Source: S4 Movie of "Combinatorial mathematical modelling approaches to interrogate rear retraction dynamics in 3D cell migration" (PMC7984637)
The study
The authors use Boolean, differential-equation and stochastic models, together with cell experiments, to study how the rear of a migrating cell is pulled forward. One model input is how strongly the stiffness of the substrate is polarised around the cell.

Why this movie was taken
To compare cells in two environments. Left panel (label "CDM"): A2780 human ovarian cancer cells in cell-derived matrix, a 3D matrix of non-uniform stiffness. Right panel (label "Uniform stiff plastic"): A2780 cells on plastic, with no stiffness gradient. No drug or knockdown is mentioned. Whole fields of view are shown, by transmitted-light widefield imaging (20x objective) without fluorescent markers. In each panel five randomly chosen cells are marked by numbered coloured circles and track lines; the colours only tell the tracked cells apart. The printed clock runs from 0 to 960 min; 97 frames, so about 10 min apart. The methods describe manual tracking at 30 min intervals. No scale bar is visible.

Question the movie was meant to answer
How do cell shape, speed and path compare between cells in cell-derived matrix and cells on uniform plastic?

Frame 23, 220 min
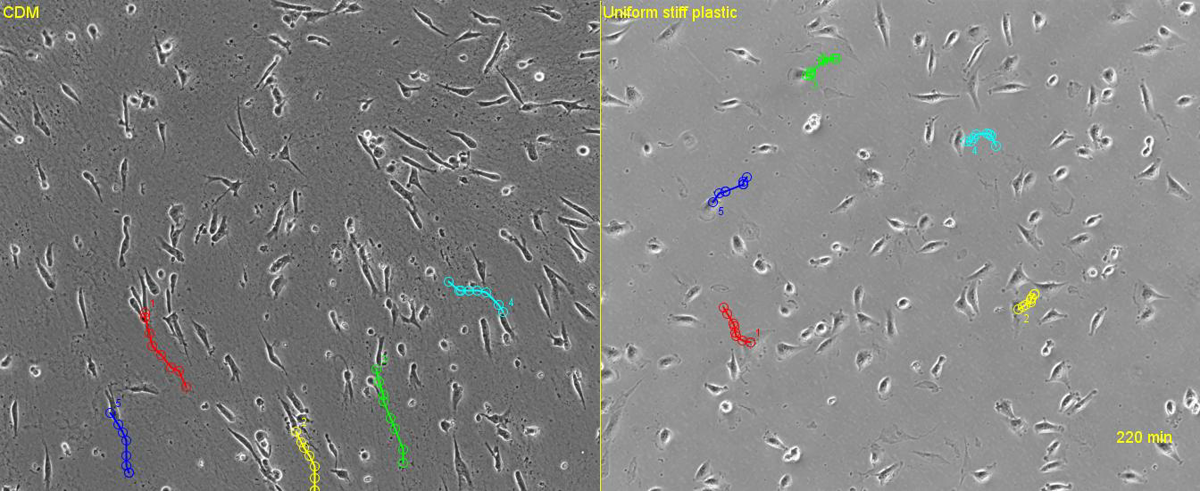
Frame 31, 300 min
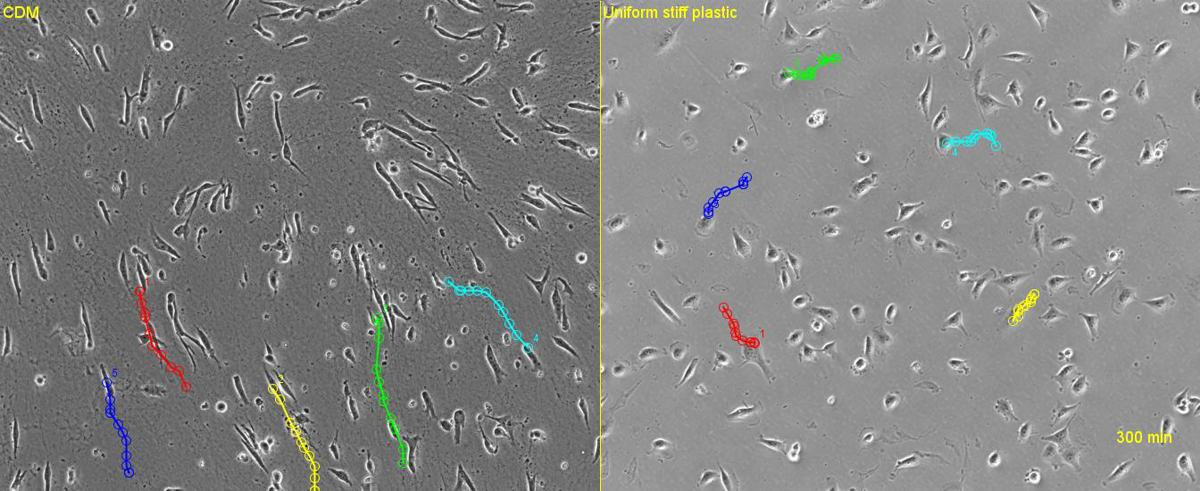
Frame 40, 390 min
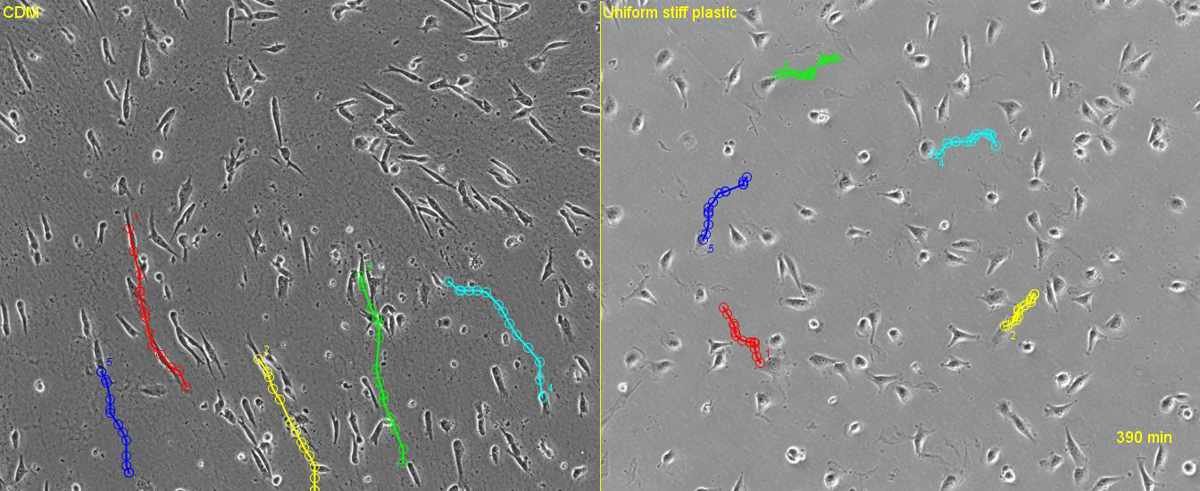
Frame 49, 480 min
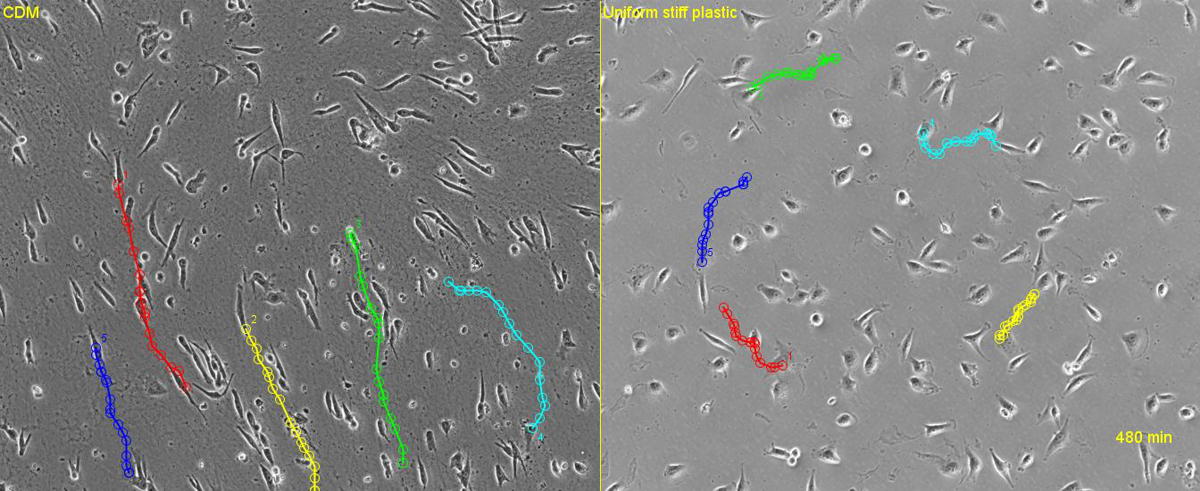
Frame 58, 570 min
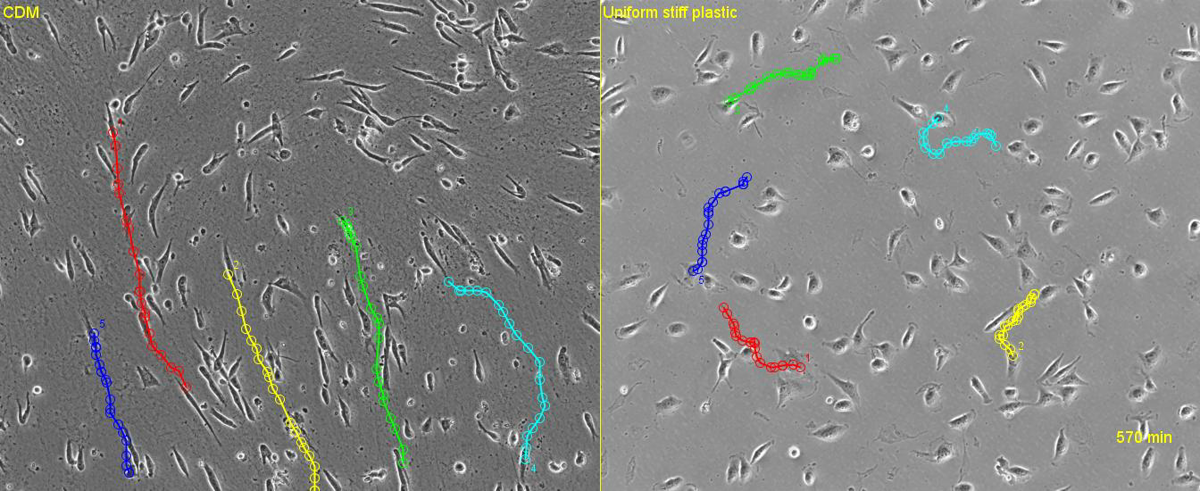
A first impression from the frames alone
One matrix site holds a multi-armed cell for about seven hours, and cell 3 later stalls at almost the same place. From about 160 to 600 min a small-bodied cell with straight radiating arms stays almost fixed relative to the stationary bodies around it, while its arms and neighbours change. It leaves after about 620 min. Cell 3 then nearly stops from 690 to 730 min with its body at roughly the same spot, and its path changes from oblique to straight there; cell 2 also bends close by. The notes blame cell 3's stall on a head-on meeting. The repeated location suggests a feature of the place as well, perhaps a fibre crossing, a strongly adhesive or stiff patch, or a topological defect in fibre alignment where no single axis wins. That cause is inference, since fibres and stiffness are not resolved.

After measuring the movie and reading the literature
Cell parks where matrix directions clash
One cancer cell sat almost still for about ten hours near a spot where the matrix grain and the cells' directions cannot be reconciled, but no other cell near that spot was measurably slowed, and the second 'stall' there happened while two cells were meeting head-on.

What is not shown comes first: nothing here tests whether the place held the cell. There is one parked cell, one defect and one matrix field, and the few other cells measured near the core were not slow.

A cell does park here. It comes in from just above in the first hour, keeps its body near (285,155) until about frame 64, roughly ten hours, then rounds up and crawls off. Drift is under 2 px. Its arms are replaced while it sits, although the western 'arm' is a small separate body, probably a shed tail piece, which stays behind.

Cell 3's slowdown is brief: 5.8 and 9.2 px per 30 min against 20-27 px before and 17-21 px after. It coincides with overlap with an oncoming cell, frames 68-78, and ends as they separate. Cell 3 had a longer slow spell elsewhere, frames 46-58. The repeated-place argument therefore fails its own stated test.

The surroundings are nevertheless unusual. Cell directions over the whole movie give a single +1/2 defect 26-41 px from the parked body at 4 of 4 smoothing scales. With the parked cell masked it remains at 5 of 5 ring sizes, but at 3 of 5 in the first five hours and 4 of 5 in the last six. After cells are masked and an oblique bias shared by both panels is subtracted, the background grain matches cell directions (0.80-0.85, chance about 0.35; plastic 0.03-0.07). Early grain predicts late cell directions (0.85 against 0.26). Background alone puts a +1/2 point 4-66 px from the site in 8 of 10 maps and none in two sparse ones; without the bias correction it is not seen, and another defect pair on the left recurs with no matching cell pattern. So the matrix probably carries the direction pattern, while the exact core is uncertain.

For a causal role: the cell was multi-armed and had little contact in frames 18-30. Against: other tracks within 30 px were fast (5 steps, 2 tracks) and within 50 px ordinary (20 steps); order barely predicts speed (rho 0.09); early and late slow places agree no better in matrix than on plastic; another cell seems parked in an aligned region.

The source paper uses this movie for migration efficiency only. Defects that alter motion are known in confluent layers (PMC8337086) and on ridges (PMC10372565). In 8 searches I found no matrix half-defect under sparse cancer cells. It is a lead: many defects, stained fibronectin, and dwell and arm number against distance would decide it.

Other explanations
1. Head-on contact explains cell 3's stall (about 0.8). For: overlap spans the slow steps and speed returns on separation; this is the finder's own refuting condition. Against: slow spot is 10-14 px from the earlier parked body. 2. The parked cell was intrinsically slow or in a cell-cycle state (about 0.35 for the parking). For: it rounded up before leaving; 1 other cell, near (271,357), also looks parked in frames 9-25 or longer in an aligned region. Against: no division seen; it then migrated normally. 3. Blocking by neighbours (contributory, about 0.25). For: the northern cell's process touches it from about frame 32 to 56, another cell in frames 12-17. Against: little contact in frames 18-30. 4. A sticky or stiff patch that slows every visitor (about 0.07). Against: 1 cell passing just above in frames 76-95 goes from x about 255 to 335 px, though it bends and slows near x=297 in frames 83-88; nearby tracks not slow; early-late speed maps correlate weakly in CDM (rho 0.24-0.27) but also on plastic (0.34). Stiffness was not measured. 5. Orientation result is a leak of cell halos into the background or depends on the bias subtraction (about 0.15). Against: early background predicts late cells, also with a 12-px exclusion (0.78; plastic 0.06). For: plastic cells are far less aligned (order 0.16 v. 0.41), so plastic is an imperfect control.

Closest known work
Nearest opened: PMC8337086 (passages): confluent mesothelial layers have +1/2 defects with inward flow (16 of 21) and raised density, hindering clearance by ovarian cancer cells. Same: orientation defects affect cell motion. Differs: defect in a confluent cell layer, not in a matrix under sparse cancer cells. PMC10372565 (opened, passages): fibroblasts on ridges imposing +1/-1 defects; denser at +1, rounder near defects in the model. Same: defect imposed by the substrate. Differs: engineered integer defects, fibroblast monolayers. PMC5809563 (opened; search words gave no match, so it tests nothing). Abstracts only: PMC13594122 (ECM and myoblast nematic fields couple, ECM remodelling stabilises defects), PMC10019763 (myoblast sheets, ECM and defects), PMC7552701 (patterned decellularised matrix guides cells), PMC6863396 (rear retraction in matrix, durotaxis). Left as new: a matrix-borne half-integer defect read from label-free images under sparse cancer cells, with 1 cell parked near it.

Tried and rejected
Run-length dwell map: contaminated by dead bodies and track overlays. Auto-tracker found 22 static tracks of at least 25 frames in CDM and 23 on plastic, many of them debris, so no rate of live parking could be given; it fragments in crowds and loses the parked cell after frame 30. Background orientation without bias removal gave a near-uniform 45-degree field in both panels; subtracting the plastic bias exposed the CDM pattern. Subtracting each panel's own mean instead still gave alignment 0.70-0.73, with 7-11 defects, including a +1/2 point 28-68 px from the site in 4 of 4 filters. The background-only maps contain extra defect pairs, one of them recurrent on the left side, so defect position from background alone is not precise. Rings on plastic enclose +1/2 in 19-33% and -1/2 in 11-14% of positions, as expected of weak order; in CDM +1/2 in 3-14% and -1/2 in none. Marker reading for cell 2 after frame 82 stuck and is not used. One script returned nothing and one failed on a library argument; both were redone.

